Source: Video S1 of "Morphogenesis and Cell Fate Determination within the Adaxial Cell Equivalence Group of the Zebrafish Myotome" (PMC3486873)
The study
The authors use live imaging, single-cell labelling and manipulation of signalling pathways in zebrafish embryos to study adaxial cells. These are slow-muscle precursors lying against the notochord; they start as columnar cells and later become elongated fibres, of two types: superficial slow fibres and muscle pioneers.

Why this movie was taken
It follows the position and shape of adaxial cells during the first phase of their differentiation. Embryos, with no drug treatment or mutation mentioned, were injected with mRNA at the one-cell stage so that all cells carry membrane-bound GFP (green, cell outlines) and nuclear mCherry (red, nuclei). Single panel, dorsal view; the anterior direction is not stated for this movie. Printed labels give time in minutes and depth in µm. The first part is a time-lapse from 0 to 30 min at the focal plane of the dorso-ventral midline; the second part steps through planes above and below it at 30 min, so changes there reflect depth, not time. No scale bar.

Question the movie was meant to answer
How do adaxial cells change shape and position over this period, and do cells at different positions in the somite behave alike?

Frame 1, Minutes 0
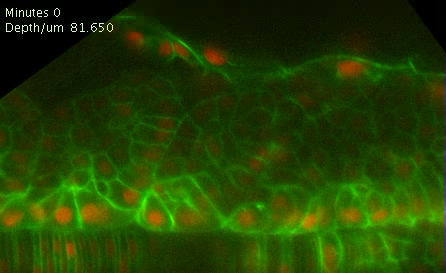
Adaxial cells, the slow-muscle precursors, form a single row against the notochord, with their nuclei close to its surface. The notochord's own cells are stacked like thin discs across its axis, most clearly beneath the left-hand adaxial cells. Lateral to the row lie smaller, polygonal somite cells, mostly future fast muscle, and flat surface cells enclose the tissue. From other work, Hedgehog from the notochord commits adaxial cells to the slow fate. They then change from columnar to elongated, and most migrate to the myotome surface, while muscle pioneers remain at the midline, where the horizontal myoseptum forms. Membrane GFP and nuclear mCherry are in all cells, so they report shape and position, not fate. The movie tests whether adaxial cells reshape in step or according to their place in the somite.

At the start, the cells already differ. Some are tall and wedge-shaped, including one with a broad base on the notochord and a narrow lateral tip. A neighbour is lower, with a long face along the notochord and a somite cell indenting its lateral side. Further right, the cells are narrower and more closely packed. This is probably an early, mixed stage of reshaping, though one plane could cut similar cells at different levels. None yet looks like a somite-long fibre.

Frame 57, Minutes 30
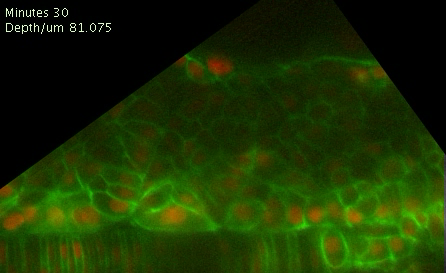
The adaxial cells begin elongating along the notochord, and they do not all do so in step. In the middle somite, two cells shared the notochord face at the start, separated by a wall. Their nuclei draw closer, the wall disappears from this plane between about 20 and 25 minutes, and the right-hand nucleus dims by 25 minutes and is gone at 30. One low, lens-shaped cell then spans the somite, tapering toward both borders, its nucleus moved toward the centre. Its neighbour probably slid dorsally or ventrally rather than fused or died; early slow fibres are mononucleate (PMC6632013). The surrounding tissue stays within about 3 µm of one level, so focus drift is unlikely to explain all of this.

The somites also slide along the notochord. Lateral somite cells and notochord discs move steadily in opposite directions, by a combined distance slightly over one adaxial nucleus, with the adaxial row in between. This shear probably contributes as an upright wall in the left somite tilts and is lost. At later stages in other work, notochord cells shift posteriorly relative to somites (PMC8327291).

To the right, adaxial cells remain short, and the one nearest the middle somite stays rounded. Some axial tissue there is cut as broad, outlined cells rather than discs, so the plane may lie off those somites' midline; they need not be younger. Staying at the midline is compatible with, but does not prove, a muscle-pioneer fate.

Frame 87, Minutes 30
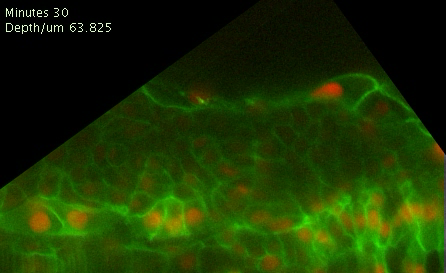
Elongation is most advanced at the dorso-ventral midline, and adaxial cells farther from it have not yet reached that shape. Time is fixed at 30 minutes here, so these differences are between cells, not changes in them. In the middle somite, the single lens-shaped cell gives way within about 9 µm to two nuclei sharing the somite's length. By 17 µm, three short, upright cells stand side by side. These are probably adaxial cells that still keep their columnar packing. The extra nucleus beside the midline cell's level fits the idea that its former neighbour slid out of plane, but does not trace that cell.

In the left somite, two broad cells meet at an oblique wall, so overlap and stretching have probably begun away from the midline there, as expected if it is older. Notochord discs fade as the plane leaves the notochord, probably dorsally. The crowded tall cells at right may then be neural tissue, not young adaxial cells. Midline-first elongation suggests a positional cue.

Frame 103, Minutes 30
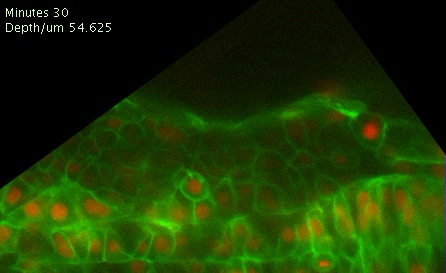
Farther dorsally, the adaxial cells are shorter and more numerous along each somite, which supports midline-first elongation. This is still a depth series at 30 minutes. In the left somite, two broad cells give way over about 9 µm to three nuclei in a row. In the middle somite, the three upright cells drop out of view near their dorsal limit, and a rounded cell of uncertain identity appears just lateral to them.

The neural tube now replaces the notochord medially. At right, tall cells with elongated nuclei end on a smooth basal surface, so this crowded tissue is neuroepithelium rather than young adaxial cells. At the neural midline, a progenitor is caught in late division: between about 60 and 57 µm its outline pinches into two lobes, each holding a compact chromosome set parallel to the midline, and the waist lies on the midline itself. It is probably in late anaphase or telophase, placing one daughter on each side, as in the crossing divisions described in other zebrafish work (PMC2791883).

Neural tissue enters first at right, so the plane is probably tilted; left-to-right differences at one depth may partly reflect dorso-ventral level rather than somite age.

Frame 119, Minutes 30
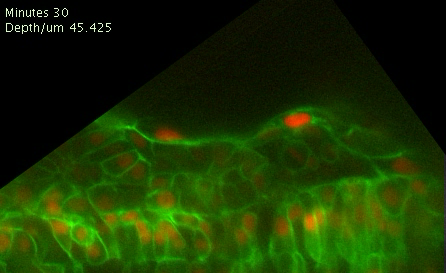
The adaxial population of the left somite runs out dorsally, so this stretch probably marks its upper edge. It is still a depth series at 30 minutes, so nothing here is movement. The three nuclei lined up beside the neural tube drop to two, then to about one, over roughly 7 µm, and no long, somite-spanning cell appears. This agrees with elongation being most advanced at the midline, but adds little about shape.

In the middle somite, the rounded cell disappears by about 48 µm, and another nucleus comes into view beside the neural tube. Without a fate marker, that cell could be a dorsal adaxial cell or another somite cell.

Medially, neural progenitors now fill the tissue along the left and middle somites too. At right the somite thins to a cell-poor space, and the surface epithelium slopes down to meet the neural tube. That supports a tilted plane, more dorsal at right, so left-to-right comparisons at one depth remain unsafe for judging somite age.

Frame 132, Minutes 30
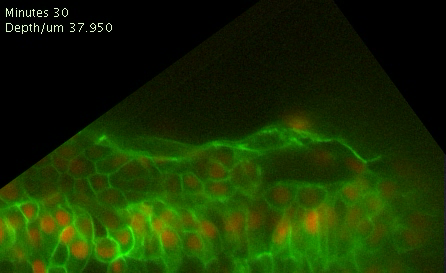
The plane has now probably passed above the adaxial population into the dorsal somite, where no row of columnar or somite-spanning cells lies beside the neural tube. This is still a depth series at 30 minutes, so nothing here is movement. The nucleus that had appeared medially in the middle somite drops out by about 42 µm, and small polygonal cells make up most of the left and middle somites. They are probably future fast-muscle or other dorsal somite cells, although without a fate marker a stray slow precursor cannot be excluded. The elongation seen at the midline therefore has no counterpart at this level.

Medially, many neural-tube cells at left look rounder, with round nuclei, where slender profiles were cut before; slender cells persist at right, so this is probably a local feature of the neuroepithelium. At right, two large rounded cells appear between the neuroepithelium and the cell-poor space. They could be neural crest or Rohon-Beard sensory neurons, but shape alone cannot decide.

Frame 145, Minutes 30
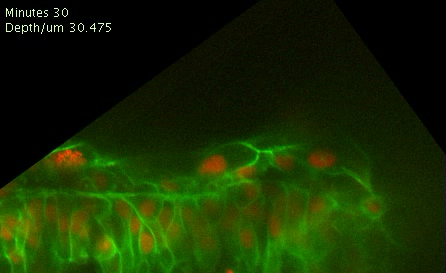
The section has now reached the dorsal edge of the somites, leaving mostly neural tube and skin. This is still a depth series at 30 minutes, so nothing here is movement. The small polygonal somite cells thin to a few nuclei over about 7 µm, and no elongated adaxial-like cell appears among them, so midline-first elongation stands but gains no new test.

The neuroepithelium is now bounded by a nearly straight basal surface along the left and middle somites, with slender cells reaching it. Their return at left confirms that the rounder profiles just below were local.

A rounded progenitor near the neural midline carries a metaphase plate roughly parallel to the midline, which predicts division across it. In other zebrafish work, such divisions place daughters on both sides (PMC2791883). Laterally, large surface nuclei are probably periderm; one has clumped chromatin, possibly prophase.

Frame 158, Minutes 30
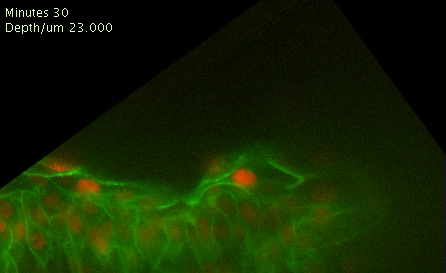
The section has left the myotome and now cuts the dorsal neural tube and its overlying skin, so it carries no further information on adaxial cells. This is still the depth series at 30 minutes. The last somite cells and the space around them pinch out over about 7 µm, and the epidermis comes to lie almost directly on neural tissue.

The neural tube's straight basal boundary breaks up at about 25 to 24 µm, and many slender profiles give way to shorter, polygonal ones. Here the plane probably grazes the curved dorsal surface and cuts cells across rather than along their length. Some of the rounder cells could be neural crest or Rohon-Beard neurons, but there is no marker to tell.

The surface nucleus at left keeps its coarse, thread-like chromatin through several planes, strengthening the case for prophase. It sits outside a bright membrane, with another nucleus appearing beneath, as expected of periderm over basal epidermis.

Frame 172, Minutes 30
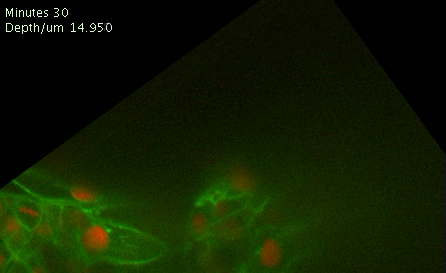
The section is now leaving the dorsal surface of the embryo, so it adds nothing on adaxial cells. This is still the depth series at 30 minutes. Over about 8 µm, packed neural cells break into two islands of tissue with a nearly cell-free gap between them. The tissue runs out there before it does at right, so the surface probably dips locally and a simple tilt is not the whole story.

At the edge of the left island, one very broad cell with a large round nucleus comes into view from about 19 µm, its outline sweeping to a blunt point. It is probably a flat surface cell cut face-on, though a large Rohon-Beard neuron is possible.

Nearby, a rounded cell just beneath the skin holds a bar of chromatin across several planes, probably a metaphase plate seen edge-on. Its place far from the neural midline, where progenitors normally divide, makes neural crest or basal epidermis plausible.

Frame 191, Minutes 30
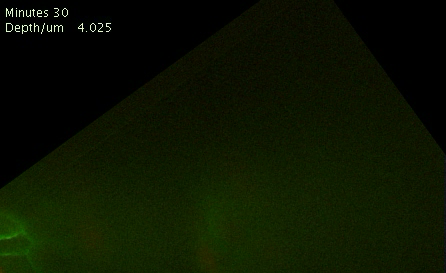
The section passes out through the embryo's dorsal skin, so it says nothing more about adaxial cells. This is still the depth series at 30 minutes, and the loss of cells reflects the plane leaving tissue.

In the right-hand island, a loose group of cells gives way by about 11 to 10 µm to a few small, closely fitted cells meeting at a three-way junction. At left, similar junctions appear by about 7 µm, and only a corner of that sheet remains at 4 µm. This tight polygonal packing is typical of an epithelium, so these are probably epidermal or periderm cells cut face-on.

The broad cell's pointed outline fades before its nucleus, which is still visible near 10 µm, and no separate cell is seen over it. That favours a surface cell with a bulging nucleus over a buried Rohon-Beard neuron, though thin membranes lying flat could be missed.

Midline-first elongation remains supported by the dorsal half only; the series so far has not sampled ventral adaxial cells.

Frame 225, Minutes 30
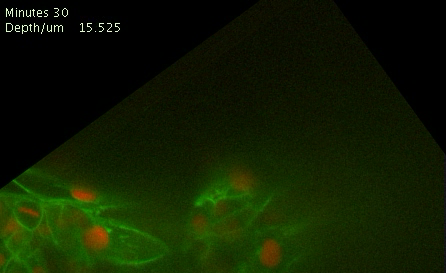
The depth series has reversed, passing just outside the embryo and back in through the dorsal skin. Time is still 30 minutes, so the cells' return is not growth or movement, and adaxial cells are not in view.

The re-entry clarifies the skin. Closely fitted surface cells with three-way junctions appear first, at about 6 to 9 µm, and smaller nuclei sit beneath their boundary by 12 µm. The broad cell's round nucleus is sharp at 12 µm, before its full pointed outline at 15.5 µm, again favouring a surface cell whose nucleus bulges outward. A flattened nucleus lies outside the bright membrane that bounds the neural tissue, so it belongs to the skin, either periderm or basal epidermis.

The metaphase plate beneath the skin lies roughly parallel to the nearby skin boundary, predicting separation toward and away from it. That slightly weakens basal epidermis, which usually divides within its sheet, relative to neural crest, but spindles can rotate before anaphase. Seeing the plate again is not evidence that mitosis has paused.

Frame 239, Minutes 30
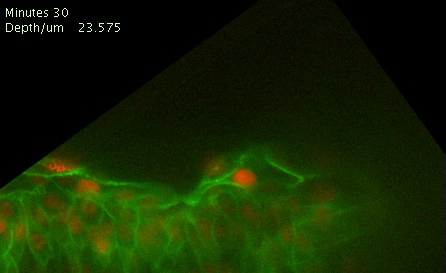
The section moves deeper from the dorsal skin into the neural tube, so adaxial cells remain out of view. Time is still 30 minutes, and the two tissue islands join because neural cells lie beneath the gap, not because tissue closes it. Neural nuclei and walls bridge it by about 20 µm, with skin following the dip.

The broad, pointed cell loses its outline by about 20 µm and packed neural cells replace it. It is therefore shallow and overlies them, again favouring a flat surface cell.

The flattened nucleus at left lies beneath a membrane by about 21 µm, and at 23.6 µm the thread-like, possibly prophase nucleus sits outside that membrane. The flattened nucleus therefore probably belongs to basal epidermis and the thread-like one to periderm. At right, another nucleus is similarly separated from neural tissue by a bright membrane.

The metaphase plate fades near 21 µm, having spanned roughly 8 µm in depth, as expected of a disc seen edge-on.

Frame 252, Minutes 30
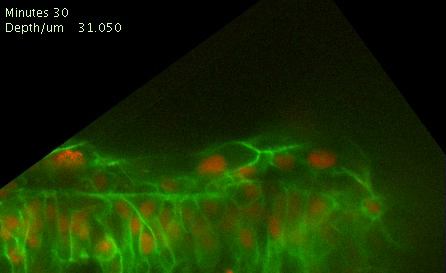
The section moves deeper into the dorsal neural tube and reaches the space where the myotome's dorsal edge begins, but no adaxial cells are in view yet. Time is still 30 minutes, so nothing is moving. The neural tube's straight basal boundary appears first at left, by about 27 µm, and extends along the left and middle somites by 31 µm. Rounder neural profiles give way to slender cells reaching that boundary, as expected when the plane leaves the curved dorsal surface and cuts neuroepithelial cells lengthwise.

Epidermis and neural tube separate with depth, and a few small nuclei lie between them, probably dorsal somite cells or neural crest.

The skin's layering becomes clearer. The thread-like, possibly prophase nucleus gains a membrane on its outer side by about 30 µm, and a large nucleus at right lies under a similar arch, with a smaller nucleus beneath. These arches are probably the periderm's outer membranes, with basal epidermis below, although an overlapping neighbour could look similar.

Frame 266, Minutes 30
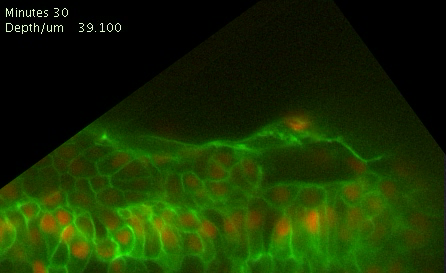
The section re-enters the dorsal somite, but still lies above any recognisable adaxial row. Time is still 30 minutes, so nothing is moving. Small polygonal cells, probably future fast muscle or other dorsal somite cells, fill the space between skin and neural tube, first at left by about 35 µm and then in the middle somite by 38 µm. A few have broader outlines, but none tapers from border to border like the midline cell. At right, the somite still gives way to the cell-poor space, as expected of a tilted plane.

The neural tube's straight basal boundary breaks up from left to right by about 38 µm, and rounder profiles return there while slender cells persist at right. This agrees with a local feature of the neuroepithelium at this level.

The rounded progenitor near the neural midline, clearest at 34 to 36 µm, is probably the one seen on the way out, its plate again parallel to the midline. It is not evidence of a new division.

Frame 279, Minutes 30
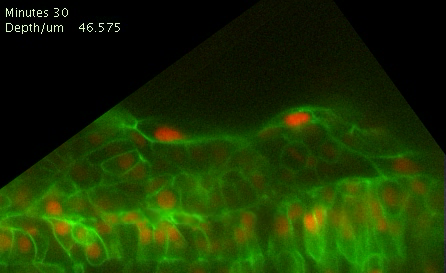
The section approaches the dorsal limit of the adaxial population, where candidate cells reappear singly rather than as a row. Time is still 30 minutes, so nothing is moving. In the middle somite, a round nucleus emerges against the neural tube's basal boundary by about 44 µm and is sharp at 46.6 µm, matching the nucleus lost near 42 µm on the way out. A similar one lies beside the tube at left from about 41 µm. Their medial position fits dorsal adaxial cells, but without a fate marker other somite cells remain possible. Neither has a traceable somite-spanning outline, so midline-first elongation is not contradicted.

At right, rounded cells with faint nuclei occupy much of the formerly cell-poor space by 46 µm, so that space lies over somite tissue there.

In the skin, a second large, flattened nucleus comes into view outside the bright membrane, while the one at right lies under an outer arch. Both fit periderm over basal epidermis.

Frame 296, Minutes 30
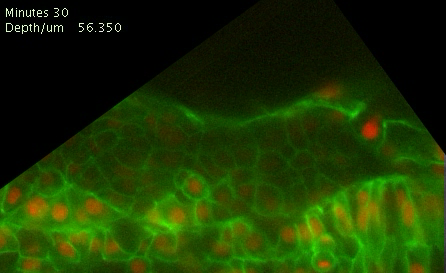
The section re-enters the dorsal part of the adaxial population, where the cells are short and several share each somite's length. Time is still 30 minutes, so nothing is moving. In the left somite, the single medial nucleus becomes two by about 50 µm and three in a row beside the neural tube by 53 to 56 µm, retracing the row seen on the way out. In the middle somite, an upright wall separates two medial nuclei by about 53 µm, with a rounded cell just lateral to them. That cell lies outside the packed row, so it could be a displaced adaxial cell or another somite cell. No cell spans a somite here, again consistent with elongation being most advanced at the midline.

At the neural midline, the dividing progenitor met earlier returns: a compact chromosome set parallel to the midline appears from about 53 µm, and by 56 µm a second, parallel set comes into view in the adjoining lobe. The two sets lie at slightly different depths, so the division is a little oblique dorso-ventrally.

At right, a compact nucleus sits in a notch in the skin, probably a rounded epidermal cell; dividing, dying or specialised cells remain possible.

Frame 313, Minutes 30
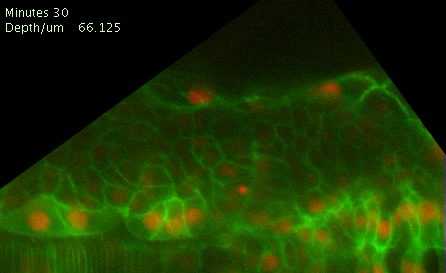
Adaxial cells become longer and fewer per somite as the section approaches the notochord, so the return pass again supports elongation being most advanced near the midline. Time is still 30 minutes, so nothing is moving. In the left somite, three nuclei give way to two by about 64 µm, with two overlapping near 61 to 63 µm as one cell replaces another in depth. At 66 µm, two broad cells meet at an oblique wall. In the middle somite, three upright cells still share the length. Notochord discs appear beneath the left somite first, so it is probably cut nearer the midline; its longer cells need not be older.

The dividing neural progenitor shows both lobes at once between about 57 and 60 µm, pinched at the waist on the neural midline, and its lateral set is the last to fade, by about 64 µm. This supports late anaphase or telophase with one daughter on each side. Around it, tall neuroepithelial profiles shorten and crowd, probably because the plane is reaching the tube's ventral part.

A small, bright nucleus among the somite cells could be pyknotic or mitotic. The notch nucleus tapers outward toward a second, fainter nucleus under an outer membrane, which argues against simple mitotic rounding; a squeezed or irregular epidermal nucleus is likelier.

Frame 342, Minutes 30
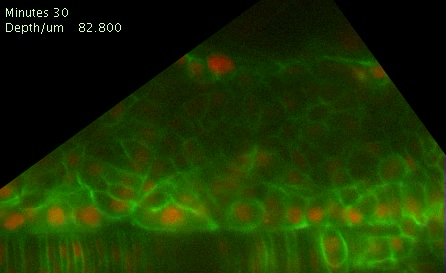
The section is probably back near the dorso-ventral midline, where the middle somite's elongated adaxial cell reappears. Time is still 30 minutes, so cells are not merging. Three upright cells give way to two nuclei by about 72 to 74 µm, and one cell with a single central nucleus tapers toward both somite borders by 80 to 83 µm. Seeing the same order in both directions confirms the dorsal-to-midline difference in this somite.

The left somite is less simple: two nuclei dominate until about 74 µm, but three lie beside the notochord by 83 µm without clear walls between them. Its cells may overlap, or one may belong to the adjoining somite, so a single spanning cell is not a general rule.

At right, neuroepithelium gives way to closely spaced nuclei along the axial boundary, probably less elongated adaxial cells, although tilt still confounds age.

The small bright nucleus fades by 72 µm; its compactness slightly favours pyknosis over a metaphase plate.

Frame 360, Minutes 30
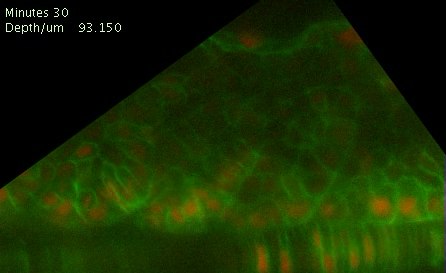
The section has probably crossed the dorso-ventral midline and now samples ventral adaxial cells for the first time. Time is still 30 minutes, so no cell is dividing. In the middle somite, the elongated cell persists to about 84 µm, then gives way to several shorter profiles with their own nuclei by 86 to 88 µm. Shorter cells therefore lie on both sides of it, supporting a positional cue centred on the midline.

In the left somite, a wall separates two broad cells by about 86 to 88 µm, so the third nucleus I noted earlier probably belongs to the adjoining somite. Smaller nuclei follow by 93 µm as the notochord discs fade; these could be ventral adaxial cells or sclerotome. Lateral to them, slender somite cells converge on the somite border.

The somite just right of the middle one lies about level with its notochord's centre near 88 to 91 µm, yet three or four nuclei still share its length. Being at the midline is therefore not enough for spanning at this time.

Farther right, notochord discs with transverse nuclei become clear, and crowded upright cells give way to two broader ones by 91 to 93 µm. That somite is probably only now being cut near its midline, as a tilted plane predicts.

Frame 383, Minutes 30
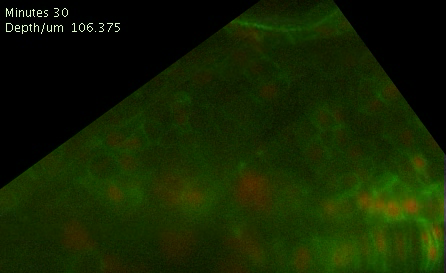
The right-hand somite shows only a weak version of the middle somite's order, with somewhat broader cells giving way to shorter ones ventrally. Time is still 30 minutes, so nothing is dividing. Two cells beside the notochord, their nuclei about one and a quarter nuclear widths apart, persist to about 98 µm; then three or four nuclei, less than one width apart, share that stretch by 102 to 106 µm. These are probably ventral adaxial cells that are still short. No single cell spans this somite, so its elongation is probably less advanced, and it adds only modest support for a midline-centred pattern.

In the left and middle somites, the section leaves the adaxial population ventrally. Notochord discs fade beneath the middle somite by about 102 µm, and the slender cells at the left border give way to a few rounder ones, possibly sclerotome or ventral somite cells. Very large, diffuse nuclei appear from about 102 µm, at and below the former notochord level. Their size suggests yolk syncytial nuclei, although blur at this depth exaggerates it.

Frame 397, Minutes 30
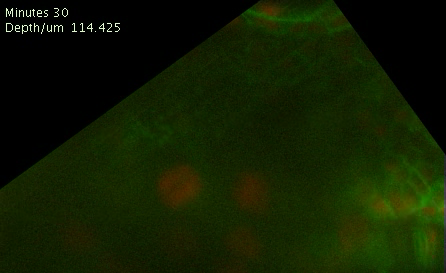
The section is leaving the ventral side of the left and middle somites and probably entering the yolk syncytial layer. Time is still 30 minutes, so nothing is moving. The last small cells there fade by about 111 µm, while one very large nucleus sharpens to a distinct round edge by 113 µm and its neighbour, clearest near 109 µm, dims. Both are about twice as wide as the adaxial nuclei beside the notochord. Because they come into focus at different depths and stay large, blur does not account for their size, which strengthens the yolk syncytial reading.

At right, the four crowded nuclei give way to two, separated by an oblique wall from about 111 µm, as the notochord discs retreat to the far edge. Neither cell has a clear somite-spanning outline. They could be the last ventral adaxial cells or sclerotome, so fewer nuclei here need not mean elongation, and the midline-centred pattern gains little. Beyond them, a rounded cell against the notochord and slender somite cells converging nearby probably mark a somite border.

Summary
Adaxial cells are slow-muscle precursors that lie against the notochord, whose Hedgehog signal commits them to the slow fate in other work (PMC6632013). At 0 min, near the dorso-ventral midline, they form one row of mixed wedge-shaped, low and narrow cells, none yet like a somite-long fibre. Over 30 min they begin to elongate along the notochord. In the middle somite, the wall between two neighbours leaves the plane at about 20 to 25 min, and one of their nuclei is gone at 30 min. One lens-shaped cell with a central nucleus then spans the somite, and its neighbour probably slid dorsally or ventrally. Stretching and intercalation therefore probably act together. Meanwhile the somites slide along the notochord by slightly more than one adaxial nucleus, which may help tilt the walls.

The rest of the movie is a depth series at 30 min. Dorsally, adaxial cells are shorter and several share each somite's length; the return pass repeats this order. Ventrally, shorter cells also appear beyond the midline. The series continues into neural tube and skin dorsally, and probably yolk syncytial layer ventrally.

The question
The movie answers partly. Midline adaxial cells change from mixed short shapes to longer ones by 30 min, but not in step. Dorso-ventral position matters: in the middle somite, one spanning cell at about 80 to 84 µm lies between three short cells dorsally (60 to 69 µm) and several ventrally (86 to 92 µm). Other somites show the trend less completely. The left has two broad midline cells and three dorsally. The one just right of the middle still has three or four nuclei at its own midline (88 to 91 µm), and the right-hand one has cells only slightly broader there than ventrally. Position along the somite may matter too: the left-hand cell of the middle pair probably becomes the spanning one, and in a companion movie an anterior adaxial cell elongates to the posterior border beside the notochord, but the anterior direction is not stated here. Only one plane was followed in time, so when cells elsewhere elongate was not seen. Plane tilt confounds somite age, and without fate markers muscle pioneers cannot be identified.

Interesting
1. The middle somite's midline cell becomes its sole occupant as its neighbour leaves the plane between 20 and 30 min. Neighbours may compete for contact with both somite borders. I am moderately sure of displacement but unsure of competition. Photoconverting one cell and imaging full volumes, then ablating a neighbour, would test this.

2. One neural progenitor is caught in late anaphase or telophase (53 to 64 µm), pinched at the neural midline with a chromosome set on each side, and another more dorsally holds a metaphase plate parallel to the midline (about 35 µm). Together they suggest divisions that place daughters on both sides, as in other zebrafish work (PMC2791883). I am fairly sure of the phases, but no division was followed in time. Time-lapse at these levels, with and without disrupted polarity proteins, would test whether the crossing daughter stays on the far side.

3. Very large nuclei, about twice as wide as adaxial ones, lie ventral to the somites (102 to 114 µm), probably in the yolk syncytial layer. Their size could reflect polyploidy. I am fairly sure of identity but not of DNA content. A yolk-cell-injected nuclear tracer would test identity, and DNA quantification would test ploidy.

